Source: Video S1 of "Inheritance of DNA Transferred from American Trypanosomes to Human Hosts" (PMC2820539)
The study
The authors study Trypanosoma cruzi, the protozoan parasite that causes Chagas disease. They use PCR, Southern blots, sequencing and in situ hybridization on blood and sperm samples from Brazilian families with Chagas disease to ask whether parasite mitochondrial minicircle DNA (kDNA) is found in the human genome, and whether it passes to descendants.

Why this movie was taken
It illustrates live T. cruzi together with embryonic cells in vitro, in the part of the paper about the germ line. The caption calls them 2.5-day-old embryonic cells; the text calls them growing stem cells from a 2.5-day-old zygote. The species of the embryo, the parasite strain and stage, and the culture conditions are not stated. It is a single-panel view with a blue-violet tint; no fluorescent marker or stain is described. The microscope, frame interval, total duration and scale are not given, and the first and last frames show no clock or scale bar. The file is an edited clip that ends with a "The End" title, and many frames are repeats.

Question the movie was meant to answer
How do T. cruzi parasites and early embryonic cells behave when they are together in culture?

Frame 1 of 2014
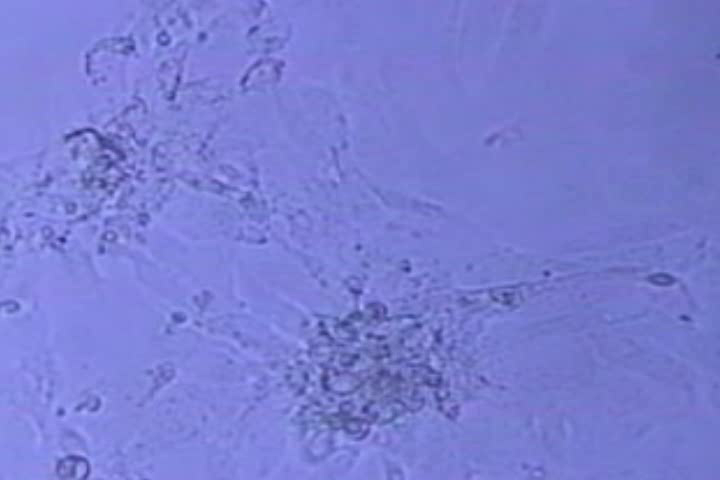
This culture brings together a protozoan parasite and early embryonic cells that might serve as its hosts. In other cell types, *T. cruzi* trypomastigotes swim with a flagellum and enter by recruiting host lysosomes to the plasma membrane. They then escape into the cytosol, multiply as amastigotes and turn back into motile trypomastigotes that burst out. Each parasite has a single mitochondrion, and its kinetoplast packs the kDNA minicircles that the study looks for in human genomes. The movie can test only the first step, whether parasites meet, attach to or enter these cells; it cannot show DNA transfer.

The embryonic cells have already grown beyond a simple cleavage-stage cluster. Rounded, refractile cells are piled into a compact colony, and thin, flattened cells with long processes spread from it over the substrate, so at least some cells are adherent. One spindle-shaped body lies along such a process. A second, looser aggregate holds irregular, curved fragments and isolated round bodies, which are probably a mixture of detached or dying cells and debris.

Small dark bodies lie around the colony, and some could be parasites. Without a stain, and before any movement is seen, they cannot be told from vesicles or debris, and no intracellular amastigotes can be resolved. Flagellar swimming would be the best identifier.

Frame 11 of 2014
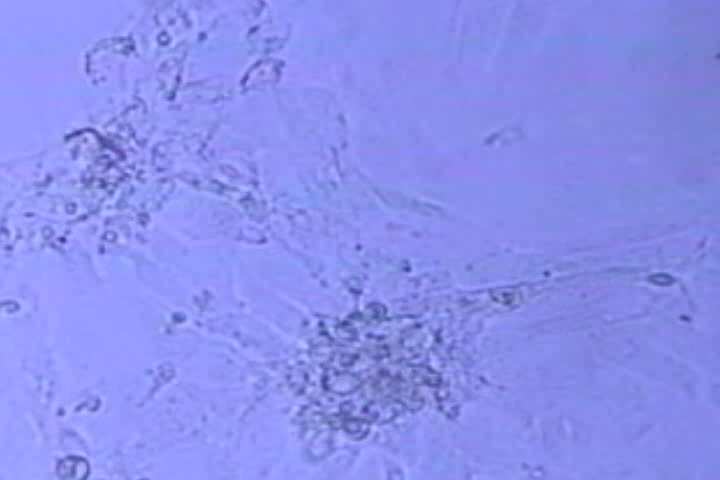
Neither the embryonic cells nor any possible parasite visibly changed over this interval. The colony, its spread cells with their long processes, and the spindle-shaped body on one process all hold their shape and place; the overall brightening is a change in exposure, not in the cells.

The small dark bodies beside the colony and the curved ones lying apart from it also stay put, so none shows the flagellar swimming that would identify a trypomastigote. They may be debris, vesicles or stationary cells, including parasites already attached to the embryonic cells. The stillness is weak evidence, though, because the interval is probably very short and the clip contains repeated frames. Spreading of an adherent cell usually takes minutes to hours, so its absence here says nothing about the colony's health.

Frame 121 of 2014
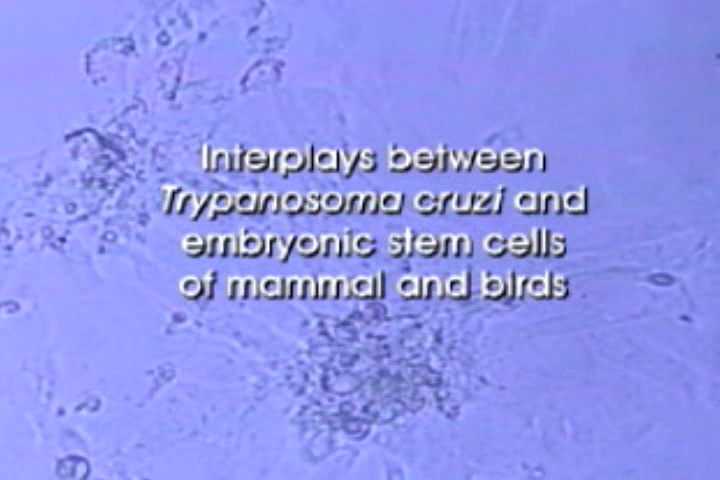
The embryonic cells and the small bodies around them again show no change. The compact colony, its spread processes and the spindle-shaped body keep their shape and place, and nothing in the uncovered areas swims. The recording appears to keep running behind the title, so the stillness is informative over this stretch: no active, free-swimming trypomastigote is visible. Attached, inactive or intracellular parasites are not excluded.

What is new is the title, which names embryonic stem cells "of mammal and birds" as the potential hosts, without saying which this colony comes from. The pairing matters because *T. cruzi* naturally infects mammals, whereas hatched birds are refractory. In other work, chickens cleared the infection by innate immunity, but parasites could establish themselves in very early chick embryos, before the immune defences matured [PMC3066158]. Isolated bird embryonic cells therefore probably test whether the cells themselves admit the parasite. These frames show no entry into either host.

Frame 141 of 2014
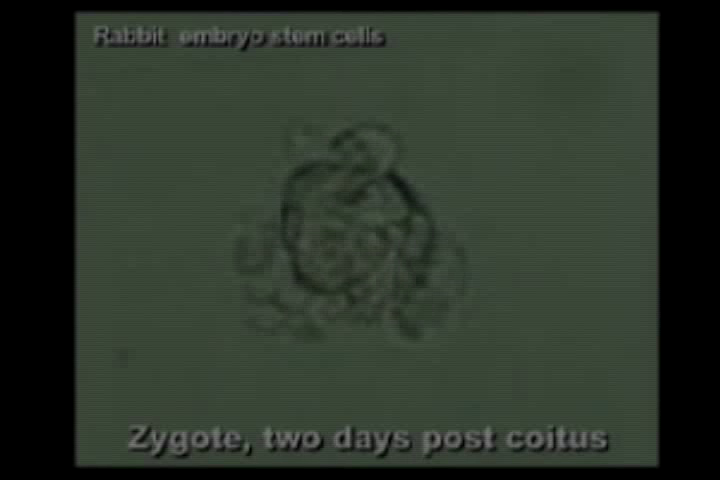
The movie cuts to a different specimen, labelled a rabbit embryo two days post coitus, so this is not the earlier colony turning into something else. Mating triggers ovulation in rabbits about ten hours later, and an embryo this age is normally a cleavage-stage cluster of roughly 8 to 16 cells or an early morula. "Zygote" is therefore probably used loosely, though individual blastomeres cannot be counted here.

The embryo has a granular, uneven interior inside a thick dark boundary, with a rounded, clear body bulging from one side and looser material around the opposite side. The boundary may be the zona pellucida, the glycoprotein shell around early embryos, or just the edge of a cell mass. The outer bodies could be escaped blastomeres, blebs or adhering maternal cells. This matters because an intact zona would probably block parasites from reaching the blastomeres. No parasite is identifiable yet.

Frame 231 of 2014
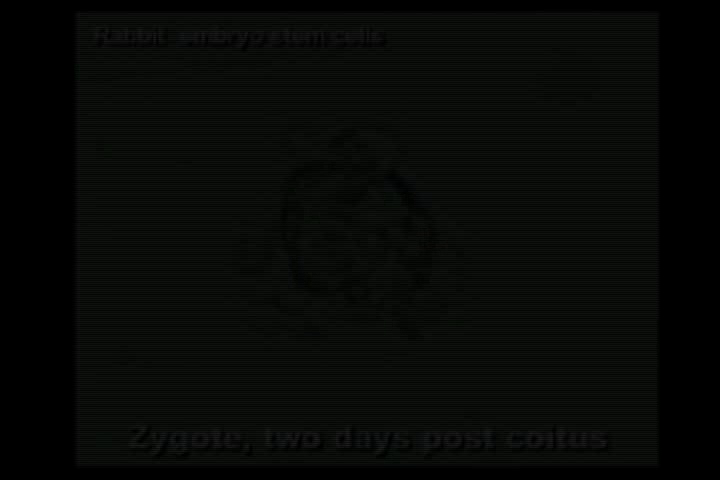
The rabbit embryo is shown as a still picture that brightens and then fades out, so its unchanged outline, clear bulging body and looser surrounding material carry no information about time. The picture cannot tell us whether the embryo is alive or dividing, or whether the small faint body lying apart from it would move. It is probably there to introduce the embryonic material before parasites are shown.

At full brightness the interior breaks into rounded lobes, probably blastomeres. In other work, rabbit embryos this age have a smooth zona pellucida wrapped in a mucin coat laid down in the oviduct. No such concentric shell is clear around this irregular mass, so the dark boundary now looks more like the edge of the cells than the zona, which may have been broken or removed. That would leave blastomeres more exposed to parasites, but a transparent coat could be missed here.

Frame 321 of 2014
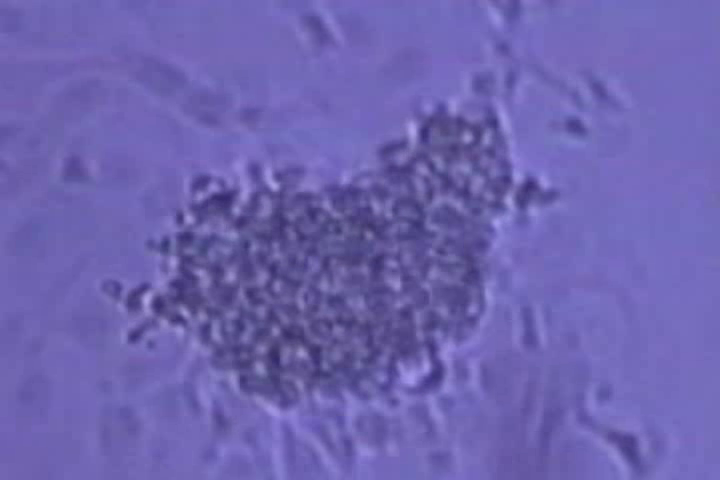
The embryonic cells now appear as multicellular colonies in culture, in two different specimens that cannot be read as one embryo growing. The first colony is a smooth-edged mound of many tens of rounded cells, far more than a two-day rabbit embryo normally contains. Its cells have therefore probably divided in culture for some time, though neither view is labelled with species or age.

The second colony is irregular, with a side lobe and a ragged margin where small rounded cells sit loosely. These may be cells with weaker adhesion, dying cells or debris. Flattened, elongated cells surround both mounds; they could be differentiating cells that migrated out, or a feeder layer supporting them.

The first colony holds its shape throughout its shot; only a small body at its edge twitches slightly, too little to identify. The second returns about 1.3 times larger after a brief fade, with its neighbours enlarged alike, so this is a change of view and shows no growth or migration. The elongated bodies nearby resemble adherent cells, and no swimming parasite is identifiable yet.

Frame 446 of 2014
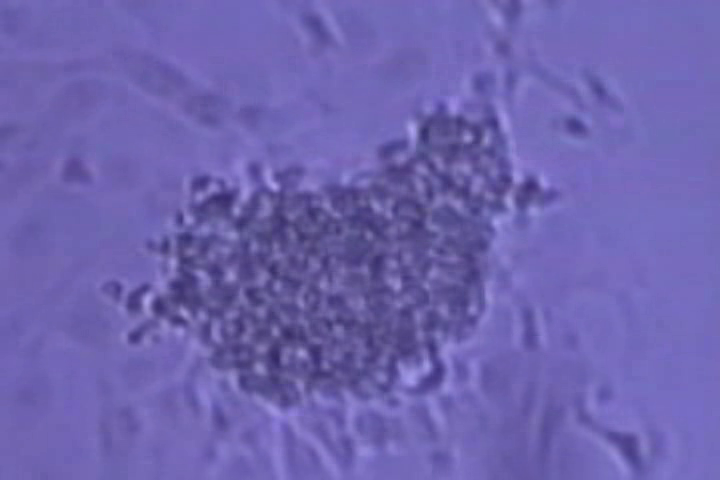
A small, active body is now working beside the embryonic colony, the first good candidate for a live parasite. It stays close to an elongated loose cell at the ragged end, and repeatedly stretches into a thin sliver and shortens to a dark spot. It also changes direction, shifts by up to about its own length over a few frames, and fades and returns as it leaves and re-enters focus. Brownian motion would jostle a speck but would not make it look alternately long and short, so a slender, motile trypomastigote is the likelier reading. A tumbling fragment is not excluded, because no flagellum is resolved.

The body never wanders more than about the length of that loose cell from it, so it may be exploring the cell surface or be partly held by it. In other work, *T. cruzi* trypomastigotes changed how they swim near mammalian cells, and the change depended on the cell type [PMC7522242]. Depth is unknown, so contact is not proven.

The colony itself keeps its form. Its side lobe and the elongated cells around it stay put, and no cell visibly divides, detaches or migrates. Parasite entry is not seen.

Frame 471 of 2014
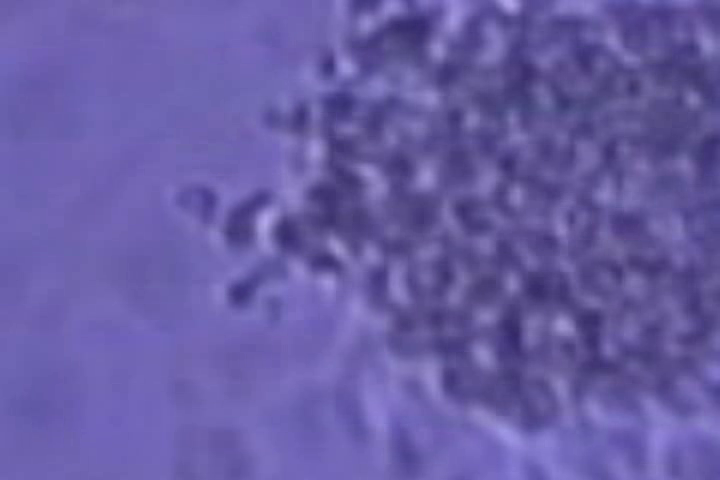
The motile body beside the ragged end can now be seen larger, because the movie plays the same recording again at about twice the size. The loose cells keep their arrangement for that reason, and the apparent enlargement is magnification, not growth. These outer bodies are about as large as the rounded cells packed in the colony, which supports their being embryonic cells or fragments of them, poorly adherent or dying, rather than parasites.

One loose cell has a rounded outer end and tapers toward the colony. It could be a cell trailing a retraction fiber, a stretched adhesion, or two overlapping pieces. It does not bend or beat.

The small body lies just beside that cell. Stretched out, it is nearly as long as a loose cell is wide, and much thinner. That shape would suit a trypomastigote if these cells are about 10–15 micrometres across, but there is no scale and no flagellum is resolved. The margin is exposed to anything in the medium, and a probable parasite is close to it; attachment remains unproven.

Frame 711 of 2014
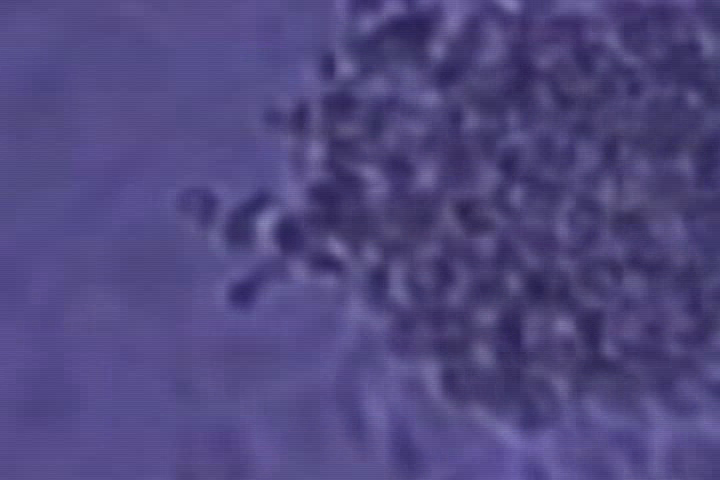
The motile body travels along the edge of the embryonic colony, the clearest sign so far of a live parasite near these cells. Its opening movements repeat the earlier view. It then passes over or under the neck of the tapering cell, comes free again, and moves in short wriggling shifts toward the packed cells. Overall it covers roughly the length of the tapering cell, turning and alternately lengthening and shortening as it goes. It reaches the mound's margin and, from about frame 665, cannot be followed.

This fits a trypomastigote moving over or close to the cell surface. It may then have slipped between or beneath the packed cells, drifted out of focus or entered a cell; the view does not separate these, so neither attachment nor entry is shown. The body's flagellum is not resolved, and a tumbling fragment carried by slow flow remains possible.

The tapering cell keeps its outline and its link to the colony, which favours a tethered embryonic cell over a parasite. It and the other loose cells rock slightly, by no more than about a twentieth of a cell width, while the packed cells barely move. Weak attachment explains that, whether a parasite, flow or vibration pushes them. No cell divides, detaches or migrates before the shot darkens.

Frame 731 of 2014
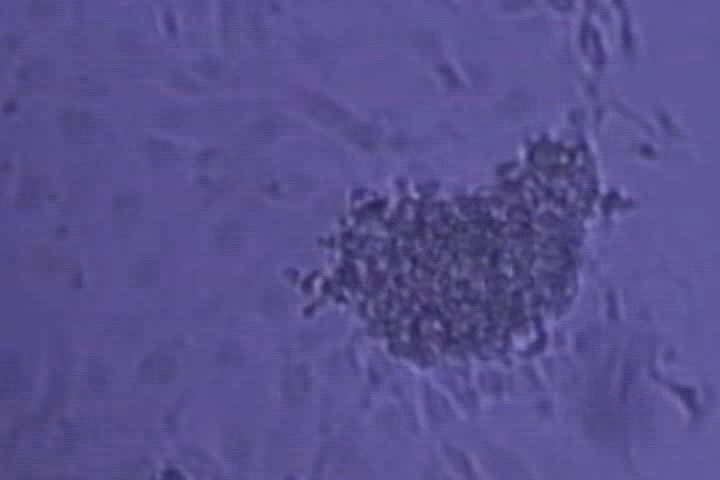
The embryonic colony is the same one, now seen whole again after the cut. It keeps its side lobe, its packed rounded cells and the loose cells at the ragged end, including the tapering cell, so its smaller size is a change of magnification, not contraction or cell loss. The loose cells have rocked without coming away, which supports their being tethered to the colony. The close-up had replayed earlier footage, however, so the repeated arrangement does not mean that they survived a long time.

The wider view shows a chain of elongated cells leading away from the side lobe, and thin processes fringing the opposite margin. These are probably cells spreading out from the colony or a feeder layer it rests on, but neither visibly moves. Many of these cells are longer and broader than a trypomastigote, which is typically about 20 micrometres long and only a few wide. A parasite would be a thin sliver here, and the motile body lost at the mound's edge cannot be picked out again. No entry is seen.

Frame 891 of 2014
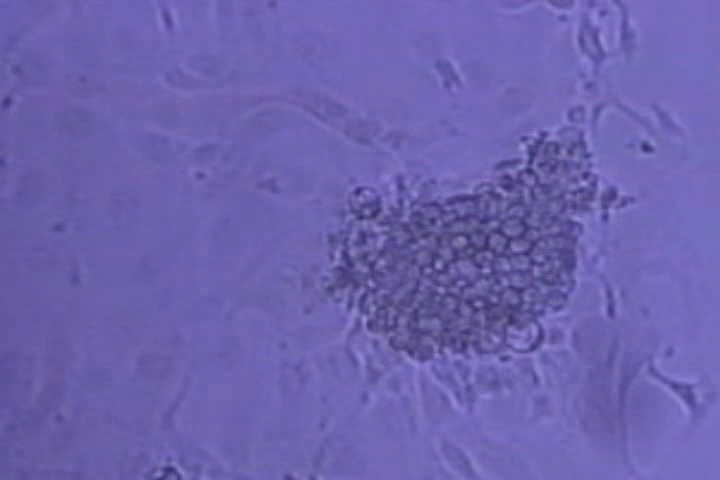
The embryonic colony is a three-dimensional mound standing above a layer of flat, spread cells, and focusing through it shows this architecture rather than any growth. As the focus moves, the flat cells vanish while the packed cells stay distinct, then return. The flat cells therefore lie lower, on the substrate, as outgrowth or a feeder layer would. The loose cells at the ragged end are sharp when the flat cells are lost and blurred now, so they have not detached; they probably overhang the dish, held by the colony rather than by the substrate.

Within the mound, closely packed rounded cells now have distinct outlines, which fits cell–cell adhesion. Two larger, clear round bodies at its margin persist through the sweep and are probably swollen cells, blebs or fluid-filled vesicles.

Fine curved threads appear briefly beside the side lobe at one focal level. They could be cell processes, optical fringes or parasites, but no swimming or entry is seen.

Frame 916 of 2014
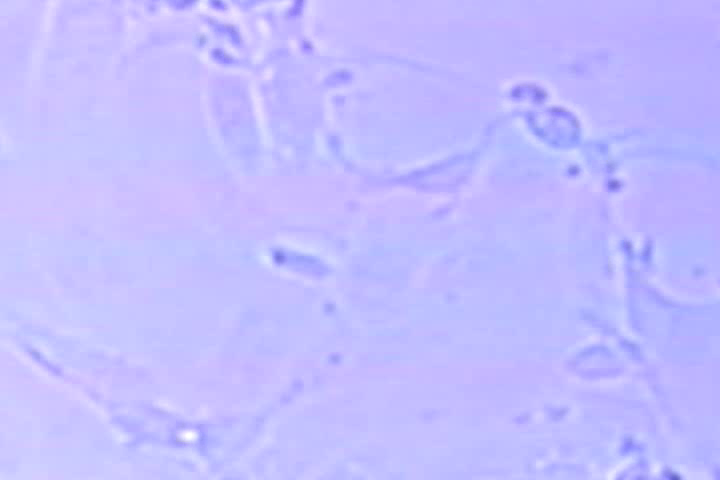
The movie leaves the packed colony for a field of sparse, spread embryonic cells, which are joined to the substrate and to each other by long, thin processes. One cell stretches into a triangular web beside a rounded, granular cell, and another tapers at both ends around a small, highly refractile spot, perhaps a vacuole or lipid droplet. Such shapes imply adhesion and cytoskeletal tension, though whether these cells grew out of a colony or form a feeder layer is not shown.

Thin cells expose more surface and hide less than a mound, so parasites should be easier to detect here. Small dark bodies lie near the rounded cell and along a beaded process; they could be debris, vesicles, process swellings or attached parasites. A short rod with a dark end lies free of its neighbours and is the most distinct candidate, but without a scale it could be a small cell or fragment. None moves as the shot fades in, and the interval is too short to call them immobile.

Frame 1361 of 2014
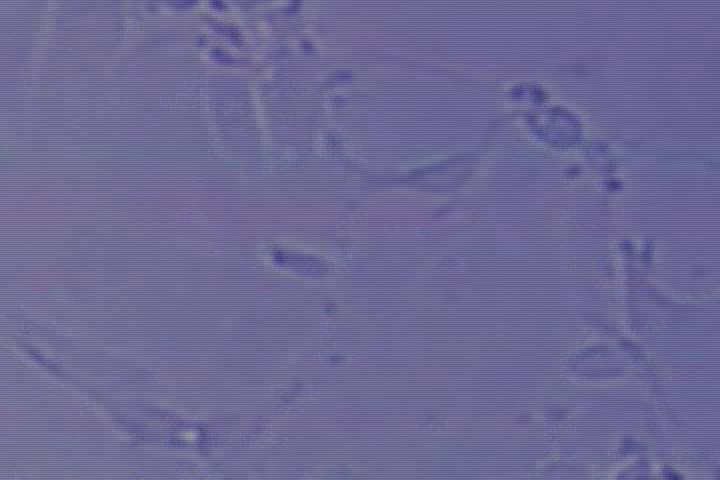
Two small structures are actively moving among the spread embryonic cells, and they look like live parasites. Beside the rounded granular cell, a thread about two-thirds as long as that cell is anchored at one end and whips at the other. It straightens, arches and bends down over and over, from the start of the shot to the end. That is how a flagellum beats on a parasite held by its body, though a beating cilium or a flagellate other than *T. cruzi* cannot be excluded.

The second is a small body that wriggles through the cell-free gap between processes. It alternately appears as a dark spot, a short bar and a pale blur, as a slender body would when it turns in and out of focus. It works its way over roughly one and a half times the length of the resting rod, reaches a swelling on the beaded process, and stays there to the end. This fits a trypomastigote that has found a host-cell process, but attachment is a guess and no entry is shown.

The host cells stay calm around them. The triangular web, the granular cell and the tapering cell keep their adhesions and shapes, so no cell visibly crawls, rounds up or divides. The short rod has not turned, bent or moved on, so a free-swimming trypomastigote looks unlikely there. The round dark bodies beside the granular cell are just as fixed. They could be debris, vesicles or nonmotile amastigotes, whose short flagellum beats only feebly in other work [PMC10128032] and would not be resolved here.

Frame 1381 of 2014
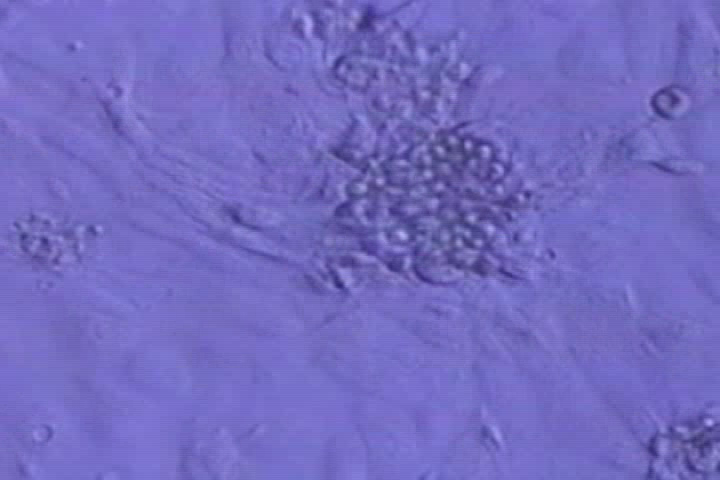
The movie moves to another culture, where embryonic cells are again organised in two ways: a compact mound of rounded cells, and flat, elongated cells spread around it. A bundle of these long cells runs in parallel into the mound's flank, which fits cells migrating out along one another or a feeder layer pulled into line by the colony's traction. Beside the mound, a looser mass has less regular outlines, probably because its cells are differentiating, poorly adherent or dying.

The rounded bodies in the mound look about half as wide as the isolated round cell nearby. That fits small, tightly packed embryonic cells. They are probably too large for amastigotes, which are only 2–4 micrometres across, but without a scale this is a guess. A separate cluster of finer granules could be a fragmenting cell or a burst host cell.

All these cells hold their places as the shot fades in, and nothing swims, but the interval is too short to judge parasite activity.

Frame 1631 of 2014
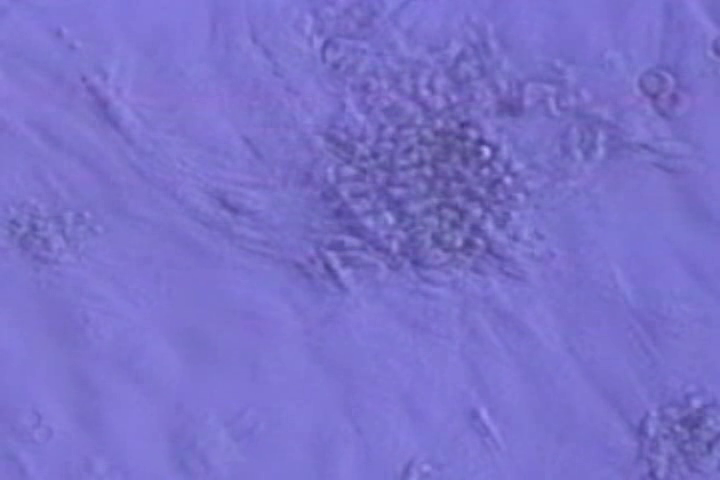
The parasite named here is now the intracellular form: the authors mark *T. cruzi* amastigote nests in the bundle of long, spread cells beside the mound, not in the mound itself. If they are right, parasites have already entered and multiplied by binary fission in these cells' cytosol, which in other host cells takes days, so entry happened before this shot. I read the bundle only as migrating or feeder cells; infected host cells must be added.

The evidence remains the authors' label. Inside the marked area I see fine parallel striations, not clearly packed oval bodies of 2–4 micrometres. Amastigotes barely move, so the unchanged picture neither supports nor weakens the claim.

At the end the two isolated round bodies each look paired, with the same offset. That is probably overlap of two shots, so it is not division, and the mound's finer texture is not cell breakdown. New rounded, irregular bodies beside the mound may be debris or cells from a later time or another focal level.

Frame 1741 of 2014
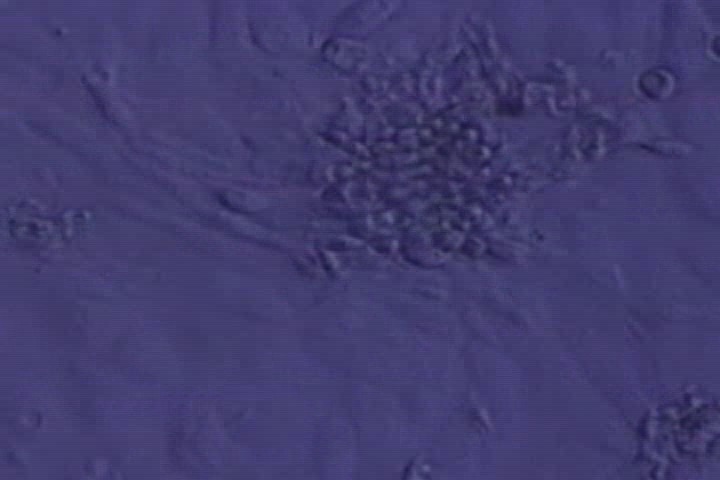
The embryonic colony remains intact and attached among its spread cells, with no visible division, detachment or cell bursting. Once the overlapping shots separate, the paired outline beside the mound resolves into one round cell, confirming that it had not divided. The irregular bodies seen earlier now form a ragged extension of the mound, with rounded and angular cells or fragments. They persist until the fade. One clump next to the tapering cell trembles slightly as a unit while the mound and the round cell stay still, so it is probably only loosely attached; whether parasites, flow or vibration move it cannot be told.

The mound's tightly packed, refractile cells and the long cells of the bundle are clearer here, probably because this shot has a different focus. In the bundle, where the authors marked amastigote nests, a lens-shaped swelling stands out along the fibres. It could be a nucleus, a spindle-shaped cell or a parasite-filled region, but no separate amastigotes can be counted inside it. The tapering cell on the mound's opposite side neither bends nor swims, so it more likely belongs to the adherent cells than to free trypomastigotes. Infection still rests on the authors' label.

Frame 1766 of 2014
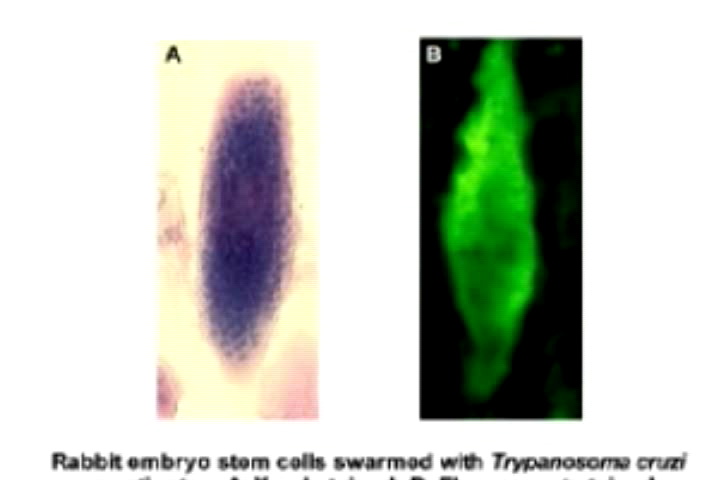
The movie now shows separate still images of what the caption calls rabbit embryo stem cells "swarmed" with *T. cruzi*, the best evidence so far that these cells can host the parasite's multiplying form. In A, a smooth, elongated body is filled with fine dark granules, which separate into dots toward its ends, around a redder centre that may be the host nucleus. This fits a pseudocyst, in which amastigotes divide in the cytosol and the host cell swells around them. Each dot could be an amastigote's nucleus or kinetoplast, though host granules or stain precipitate could look similar.

In B, a spindle-shaped cell is far more strongly labelled than its surroundings, most of all along one upper flank, but no separate parasites are resolved. The probe's target cannot be read, and no uninfected control is shown.

Both cells are elongated, which makes a parasite-filled cell a more plausible reading of the lens-shaped swelling in the live bundle, without proving it. Entry itself remains unseen.

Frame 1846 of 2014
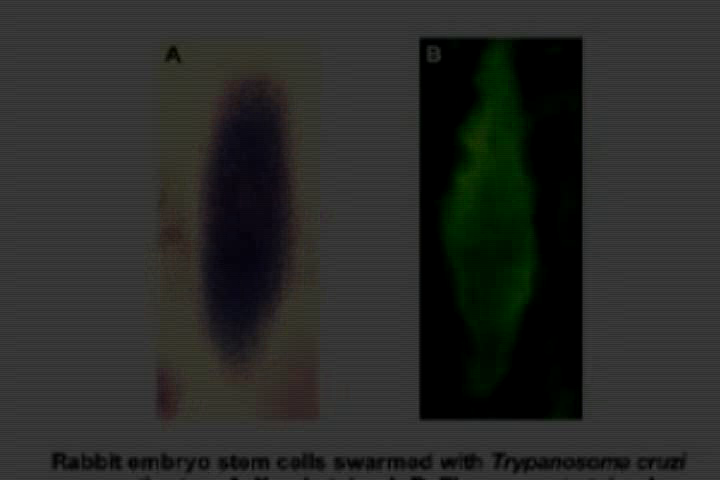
Neither rabbit cell changed, because these are still images; both fade together with their caption, so the weakening signal in B is not bleaching, clearance of parasites or release from the host.

Before the fade, A offers a useful internal comparison. The dark dots fill one elongated cell almost to its margin, leaving only a thin, paler rim, while the pale bodies beside it lack such dense granules. That makes general stain precipitate less likely and fits amastigotes multiplying in one host cell's cytosol, although a naturally granular cell is not excluded. In B, the signal spreads through the cell with dim patches inside, and faint signal also appears in neighbouring structures. The patches could be host nucleus or unevenly packed parasites, and the faint signal could be background or lightly infected cells.

Heavy infection of some cells is therefore plausible, but how the parasites entered, how fast they multiplied and whether any kDNA reached the host genome remain unshown.

